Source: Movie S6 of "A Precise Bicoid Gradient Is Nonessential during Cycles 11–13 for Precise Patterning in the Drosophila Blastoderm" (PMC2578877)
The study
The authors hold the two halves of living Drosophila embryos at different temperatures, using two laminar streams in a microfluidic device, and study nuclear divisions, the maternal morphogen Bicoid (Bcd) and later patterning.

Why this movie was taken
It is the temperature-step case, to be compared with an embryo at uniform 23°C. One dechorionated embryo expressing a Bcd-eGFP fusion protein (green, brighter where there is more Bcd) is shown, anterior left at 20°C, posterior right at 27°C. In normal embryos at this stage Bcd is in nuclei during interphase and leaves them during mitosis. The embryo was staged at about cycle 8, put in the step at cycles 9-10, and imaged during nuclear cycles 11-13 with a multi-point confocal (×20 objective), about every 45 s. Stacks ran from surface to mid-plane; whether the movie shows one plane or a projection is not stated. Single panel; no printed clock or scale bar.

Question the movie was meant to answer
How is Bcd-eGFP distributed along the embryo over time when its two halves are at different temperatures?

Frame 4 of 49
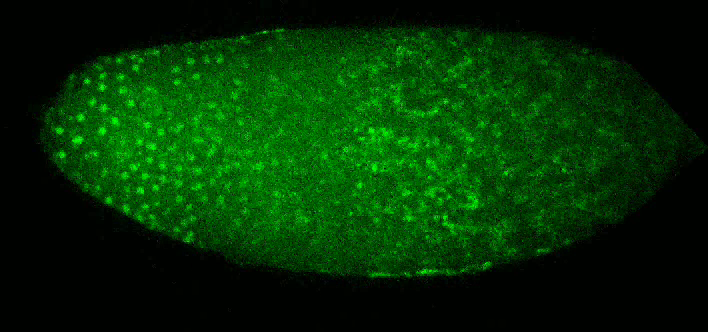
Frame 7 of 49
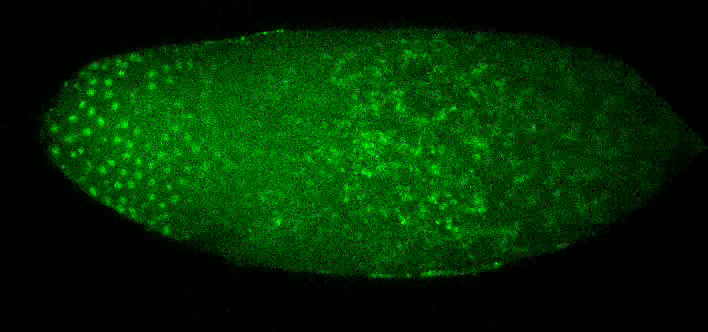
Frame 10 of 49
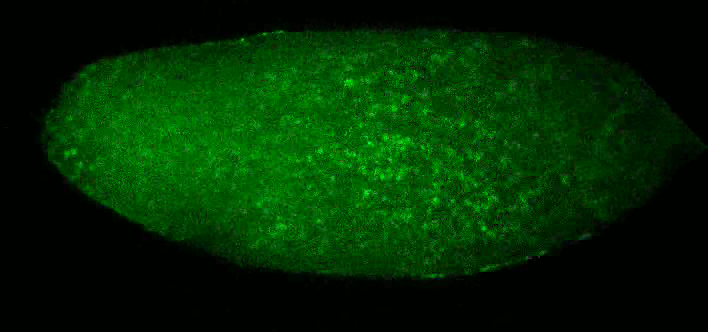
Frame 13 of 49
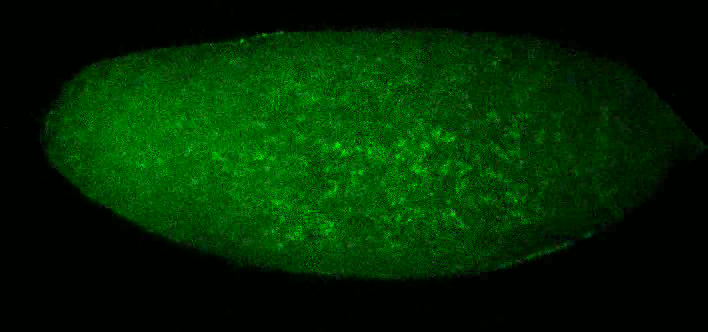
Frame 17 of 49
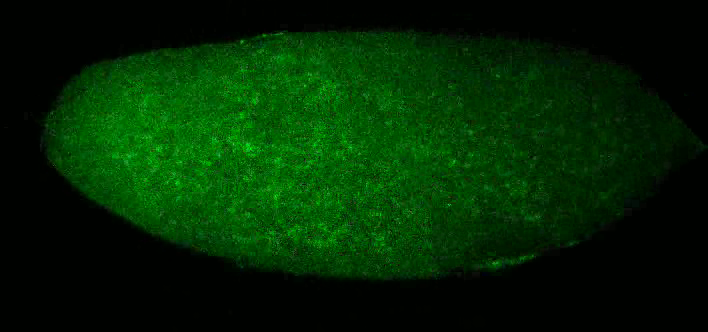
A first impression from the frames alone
Nuclear Bcd release and refilling both run from the warm side toward the pole, in two successive cycles. Seen: bright nuclei fade from the rear of the array forward (frames 4-11 and again 24-35), and refilling becomes visible near mid-embryo before the pole (frames 20-23 and 41-47). Established: local warmth speeds the cycle, and mitotic waves can spread through the syncytium by Cdk1 coupling. Nuclei near the pole have the most Bcd, so a detection threshold alone should make the pole appear to fill first; the refilling order is therefore the stronger evidence. Inference: the temperature step reorients the timing of nuclear import along the axis. The movie cannot tell a coupled wave from independent local clocks.

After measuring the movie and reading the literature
Warm-side-first Bicoid cycling in a half-warmed fly embryo
In one fly embryo with a cool front half and a warm rear half, the protein Bicoid left the front-half nuclei in an order running from mid-embryo towards the front tip in both cycles seen, the reverse of one evenly heated embryo, most simply because nuclei nearer the warm side divide earlier, a division order the source paper already plots in another embryo.

When fly syncytial nuclei divide, Bicoid leaves them and returns afterwards. The first reader saw both steps run from the warm side toward the cool anterior pole, twice. Release does so in 2 of 2 cycles of this one embryo; refilling does so clearly in only 1 of 2, and not all the way.

Three tests are missing: no chromosomes are marked here, no reversed step exists, and there is no second Bicoid step embryo. One available test came out against a general rule. In step movie S4, a late division confined to the cool half runs from the pole to mid-embryo, frame 21 to 31. The warm half does not divide then, which may explain it, but a temperature step does not always give warm-first order.

Release is clear. Contrast, scaled to its own maximum, falls from frame 5.3 at 32% egg length to 9.1 at 8%, then from 23.7 at 48% to 33.0 at 8%. The uniform Bicoid embryo shows the opposite order.

The first refill begins nearly simultaneously. The second starts near mid-embryo and reaches about 25% three to four frames later; ahead of that it is flat, and the polar bin is slightly early. The reader's view that refilling is the stronger evidence fails.

Nuclei also move anteriorly during both fades, so some of the retreat is transport. In the second fade, 64 rear tracks end at median frames 26 and 30, 33 at 32, and 77 front tracks at 34; the 12 nearest the pole scatter around 32. A rear-first order survives, but the front group is nearly synchronous. The first fade was not separated this way.

The simplest explanation, for cycles 11-13, is the division cycle. Histone step movie S3 sweeps from warm pole to cool pole, while in uniform movie S2 both poles lead slightly. Published embryos usually start at both poles, occasionally at one, so chance is not fully excluded with one Bicoid and one histone embryo. That S6 nuclei are in mitosis, and that temperature is the cause, are inferred. Coupled wave and local clocks cannot be told apart.

The source paper holds the core: Bicoid leaves nuclei in mitosis, warm nuclei divide faster, and Fig S3 plots the warm-to-cool sweep. Fig 3D-F plots this embryo; Fig S10 adds no timing. The order of Bicoid release is not stated in what I read, but follows directly. Interest is low.

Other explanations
1. The retreating edge is only nuclear transport. Partly true: nuclei move 4-12% EL forward in the second fade, and at frames 28-30 the edge moves little faster than they do. Not the whole: the edge moves about 25 px/frame in frames 24-28 against nuclear 7-11, and 64 tracked rear nuclei (33-47% EL) vanish at medians 26 and 30 against 34 for 77 front ones. For the first fade this was not separated. About 0.05 as sole cause.
2. Detection threshold, rear nuclei being dimmer. Could end rear tracks early, but own-maximum half-times keep the order, and S5 with a similar brightness gradient gives the opposite. About 0.03.
3. Focus or sinking. May delay refill in the mid-anterior bulge, where nuclei are dim (a check crops); would not explain S3. About 0.03.
4. Direct temperature effect on import apart from the cell cycle. Not excluded as an addition; about 0.05.
5. Natural one-sided wave unrelated to the step. Waves crossing from one pole occur in a small number of wild-type embryos, and S4 shows a step embryo can run pole-first. Against: S6 and S3 agree, and Fig S3 (same embryo as S3). About 0.08.

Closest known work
Nearest, PMC2578877 (source, opened): same step and same warm-to-cool division order, in a histone embryo (Fig S3). Left over: the explicit order of Bcd release in S6, its reversal against S5, and the near-synchrony of the front group; these are readouts of the same process, not a new one.
PMC3813724 (passages opened): mitotic wavefronts from near both poles with nuclear displacement; no imposed step.
PMC8641897 (passages opened): waves usually from both poles, sometimes crossing from one pole; collective yo-yo motion; no step.
PMC3616919 (passages opened): slightly longer cycles mid-embryo give apparent waves from the poles.
PMC6027435 (search result only): cites Deneke 2016 and Vergassola 2018 on Cdk1 and mitotic waves; those not opened. Recalled, not found or checked: Lucchetta 2005 and later thermal-gradient work on mitotic waves.

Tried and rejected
Absolute threshold maps gave noisy refill onset; own-maximum half-times and spot density used instead. Quadratic displacement field locks on to static pattern behind the bright edge; individual tracks used as a check. Co-moving analysis of the first fade not done. Posterior half of S6: no usable nuclear Bcd signal. Refilling as the stronger evidence: rejected. S4 as a repeat: it came out against. S5 frame interval is unstated, so only order is compared.

